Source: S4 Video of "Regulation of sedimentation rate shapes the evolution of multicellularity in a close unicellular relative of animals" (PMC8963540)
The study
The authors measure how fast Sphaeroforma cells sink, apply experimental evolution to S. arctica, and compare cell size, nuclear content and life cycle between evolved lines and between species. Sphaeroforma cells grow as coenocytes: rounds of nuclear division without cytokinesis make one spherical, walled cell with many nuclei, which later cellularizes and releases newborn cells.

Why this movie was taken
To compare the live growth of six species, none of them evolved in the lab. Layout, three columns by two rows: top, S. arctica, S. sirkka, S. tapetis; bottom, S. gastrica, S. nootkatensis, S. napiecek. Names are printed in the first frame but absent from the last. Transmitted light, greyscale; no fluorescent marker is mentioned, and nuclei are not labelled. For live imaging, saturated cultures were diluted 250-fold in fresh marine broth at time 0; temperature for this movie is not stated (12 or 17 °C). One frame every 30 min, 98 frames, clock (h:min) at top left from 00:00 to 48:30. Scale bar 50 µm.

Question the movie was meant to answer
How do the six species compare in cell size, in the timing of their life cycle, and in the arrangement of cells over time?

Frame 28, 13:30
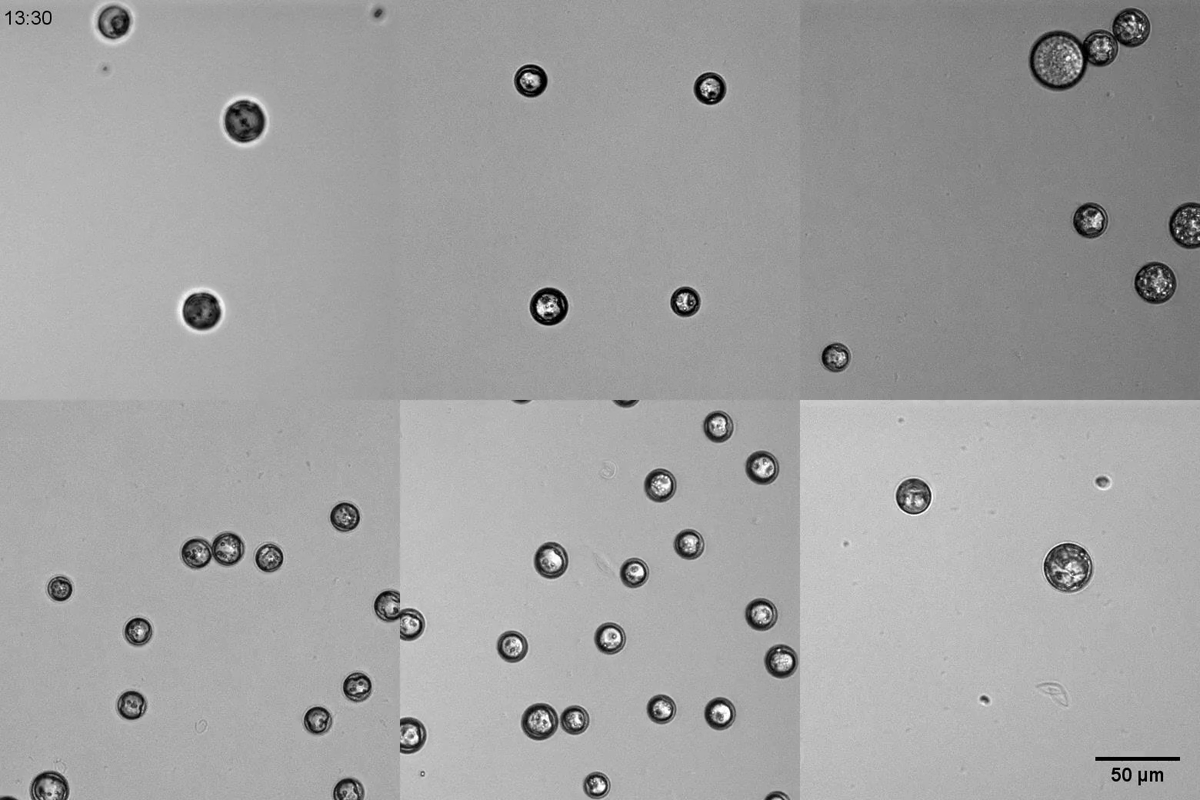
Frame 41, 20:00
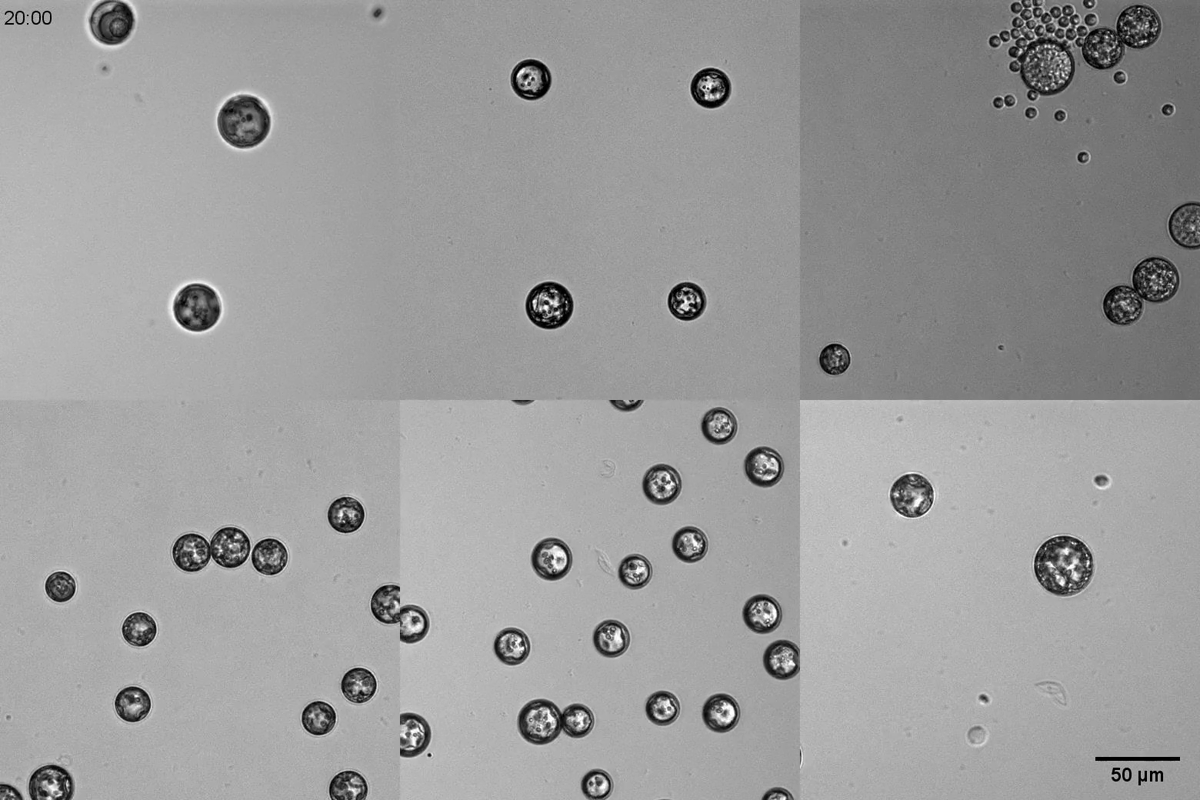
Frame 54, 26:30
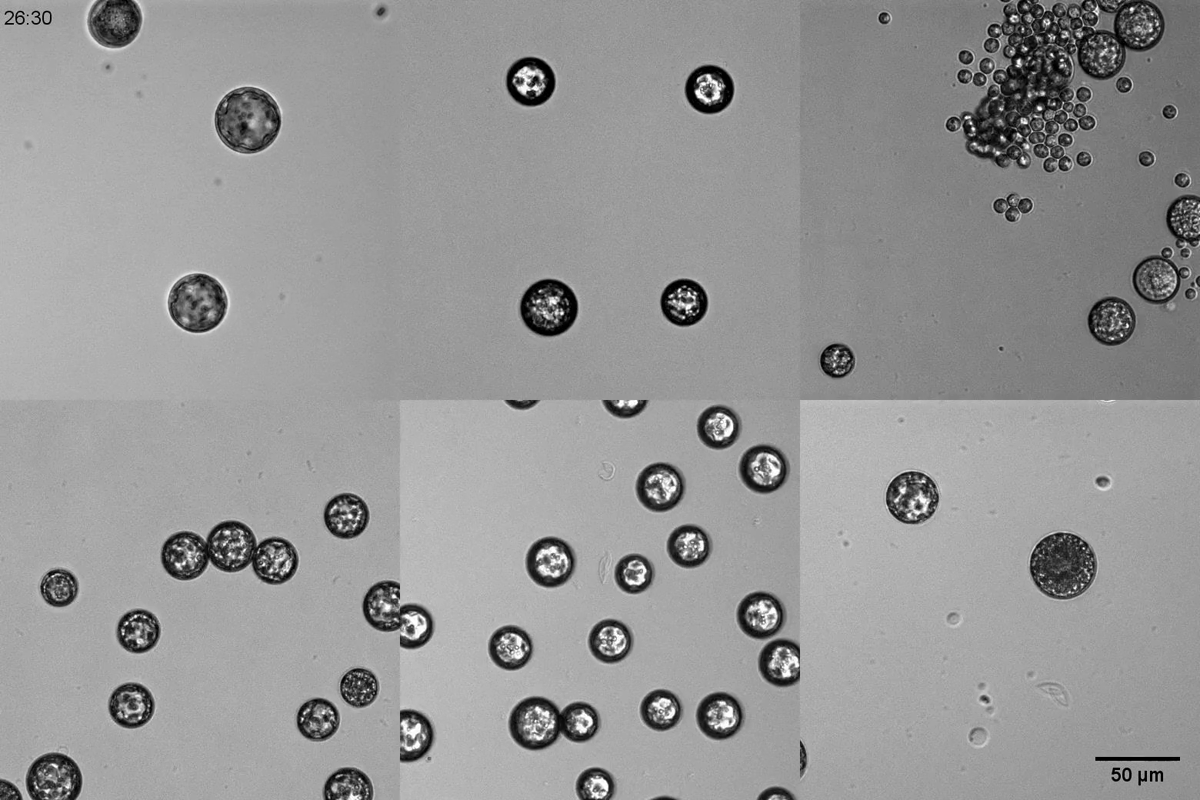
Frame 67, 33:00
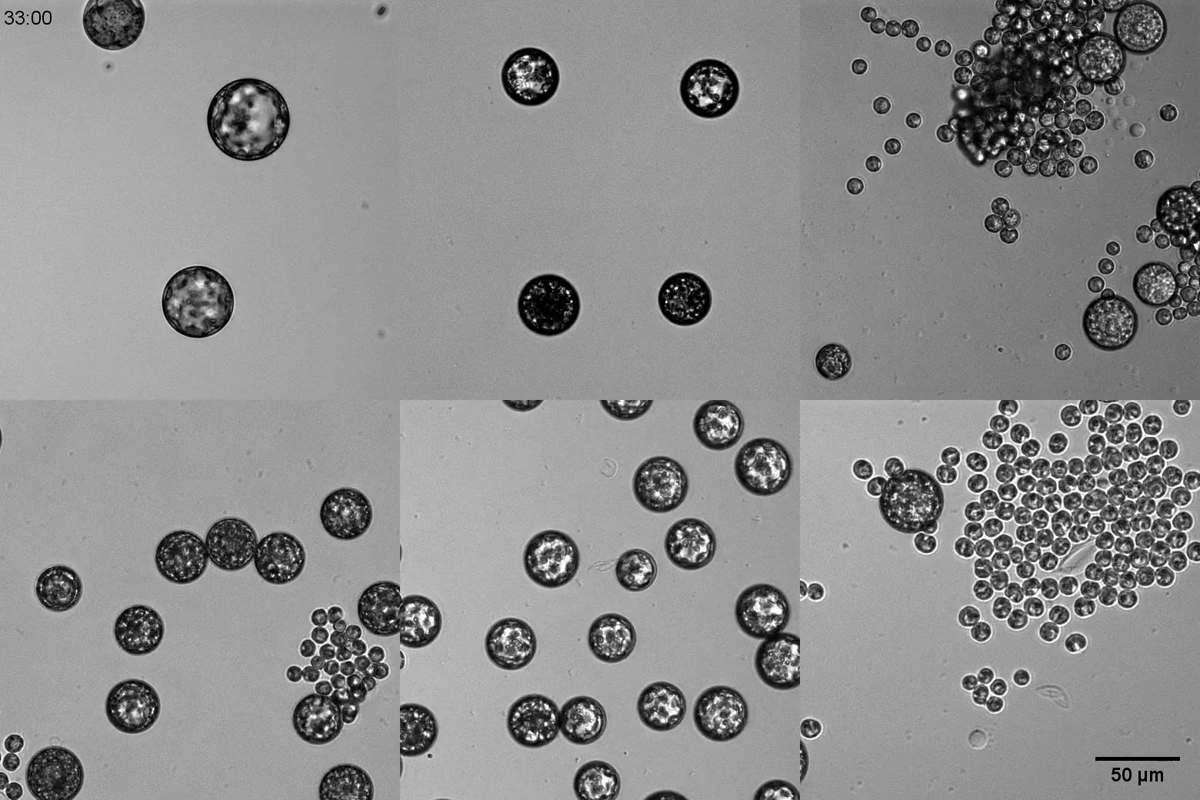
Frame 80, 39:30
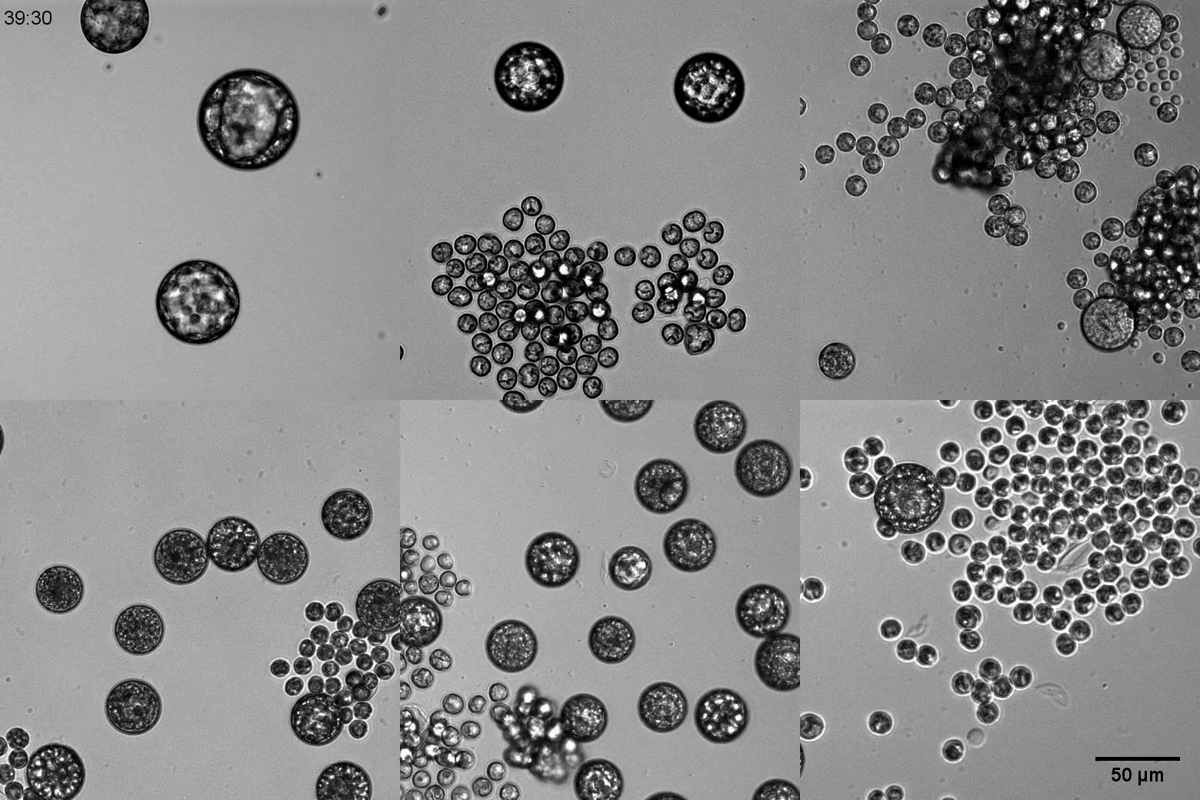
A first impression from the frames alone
More than 100 newborns go from packed to an evenly spaced sheet within 30 min. Seen: at 28:30 daughters are packed behind a peeling wall; at 29:00 they lie in a single layer, mostly not touching, across a disc roughly twice the mother's diameter or more, with fairly regular gaps. S. tapetis and S. sirkka broods first appear as heaps. Established: no flagellated stage is described in the background. Inference: stored pressure or a swelling hydrated matrix between daughters may push them apart, or newborns may be briefly motile. Regular gaps favour a shared matrix or repulsive coat over simple collapse. Such active separation would lower sinking speed.

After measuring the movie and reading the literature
Newborns spill into a crowded single layer
In one brood filmed clearly, about 118 newborns of the single-celled Sphaeroforma napiecek went from a packed ball to a mostly single layer within half an hour, spaced no more evenly than chance packing of spheres would give.

Sphaeroforma grows as one walled cell with many nuclei, divides internally into walled daughters, then bursts. The first reader saw an S. napiecek brood go from packed ball to wide, evenly gapped sheet in one 30-minute interval and proposed stored pressure, a swelling matrix or motility. The test that would settle the cause, filming that interval, cannot be made from this movie.

The change is real in the one brood that can be measured. A 43 µm mother becomes a ball displaced from its shed wall at 28:30 and 118 newborns across 126 µm at 29:00. Debris hardly moves, so it is not a splice or stage jump.

The even spacing is not supported. A measure that does not depend on cell diameter, neighbour distance over root area per cell, is 0.86, as for simulated bare discs; discs with an invisible coat give 0.94 and are more regular than what is seen. Area per cell varies more than in any simulation. Whether neighbours touch is less certain: 85% are within 1.1 diameters if cells are 9.1 µm, but 63% at 8.3 and 34% at 7.9 µm. Edge profiles favour 9-10 µm. Bright halos probably suggest the gaps.

Most of the width follows from flattening: a contact layer would already span 94-108 µm. The extra 20-30% is unexplained and leaves room for a push. Afterwards, 101-105 cells per pair move 3-4.5 µm rms per half hour, less than free Brownian motion allows, though 19 of 105 moved over 6 µm at first, with slight outward drift. Active movement is not needed, but motility before 29:00 is untested.

Other broods behave similarly by eye: a second S. napiecek, two S. sirkka (one slower, over an hour) and one ancestral S. arctica in S2 Video. Evolved clumping lines mostly stay compact, and so does one S. tapetis brood. This suggests that detachment before release governs spreading, an inference from few broods.

The paper prints a closely similar brood in Fig 5B, plots detached cells in Fig 5C, and says that S. napiecek does not form clumps and that the genus is immobile. Earlier S. arctica work describes detachment and wall building before release.

Passive collapse of detached spheres is the best account, perhaps helped by a push as the wall opens. Only the spacing measurement, from one brood, is new. The suggested effect on sinking was not tested.

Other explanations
1. Elastic or osmotic decompression at rupture adding a push: 30-40% as a contributor. For: ball displaced beside its wall; newborn volume sums to 1.13 times the mother's as spheres, though this is very sensitive to diameter. Against: not needed for most of the area. Untested at 30 min intervals.
2. Swelling matrix or repulsive coat: about 5%. A coat predicts NN over root area of 0.94, CV 0.05 and psi6 0.54-0.60; observed 0.86, 0.079 and 0.49. A coat thinner than about one pixel is not excluded.
3. Newborn motility: about 5%. For: 19 of 105 matched cells moved over 6 µm in the first half hour. Against: Brownian motion allows that; drift falls to about 0 by 30:30-31:00; the paper calls the genus immobile. Motility before 29:00 is untested.
4. Stage shift or vibration: about 5%; debris and the neighbouring coenocyte hardly move. Local convection is not excluded.
5. Behaviour peculiar to S. napiecek: not supported, since S. sirkka and S. arctica broods also spread. S. napiecek may flatten more completely; n is too small.

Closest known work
Nearest: PMC8963540 (source; opened): same species and release of detached cells, contrasted with clumpers. Left as new: only the spacing measurement in one brood.
PMC6855841 (opened in passages): S. arctica daughters detach after flip and build walls before release; different species, no spacing analysis seen.
PMC6013282 (opened in passages): S. arctica burst and release of daughters.
PMC4739763 (Creolimax; seen in search, not opened).
Searches found no report of matrix-driven or repulsive spreading in this group.

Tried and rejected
Dark-threshold segmentation merged the sheet (49 objects) and was dropped; blob plus watershed found 119, checked by overlay. The 53.9 µm automatic size of the frame 58 ball includes shed wall, so no swelling factor is claimed. The first report's contact claim was too firm; it depends on diameter and is now secondary to a diameter-free test. The first tracking excluded moves over 6 µm; rerun with wider radii. At 24 µm radius, rms is 4.9-5.6 µm but mismatches are likely. Spacing counts in other broods include false hits in large cells and heaps and are not used.

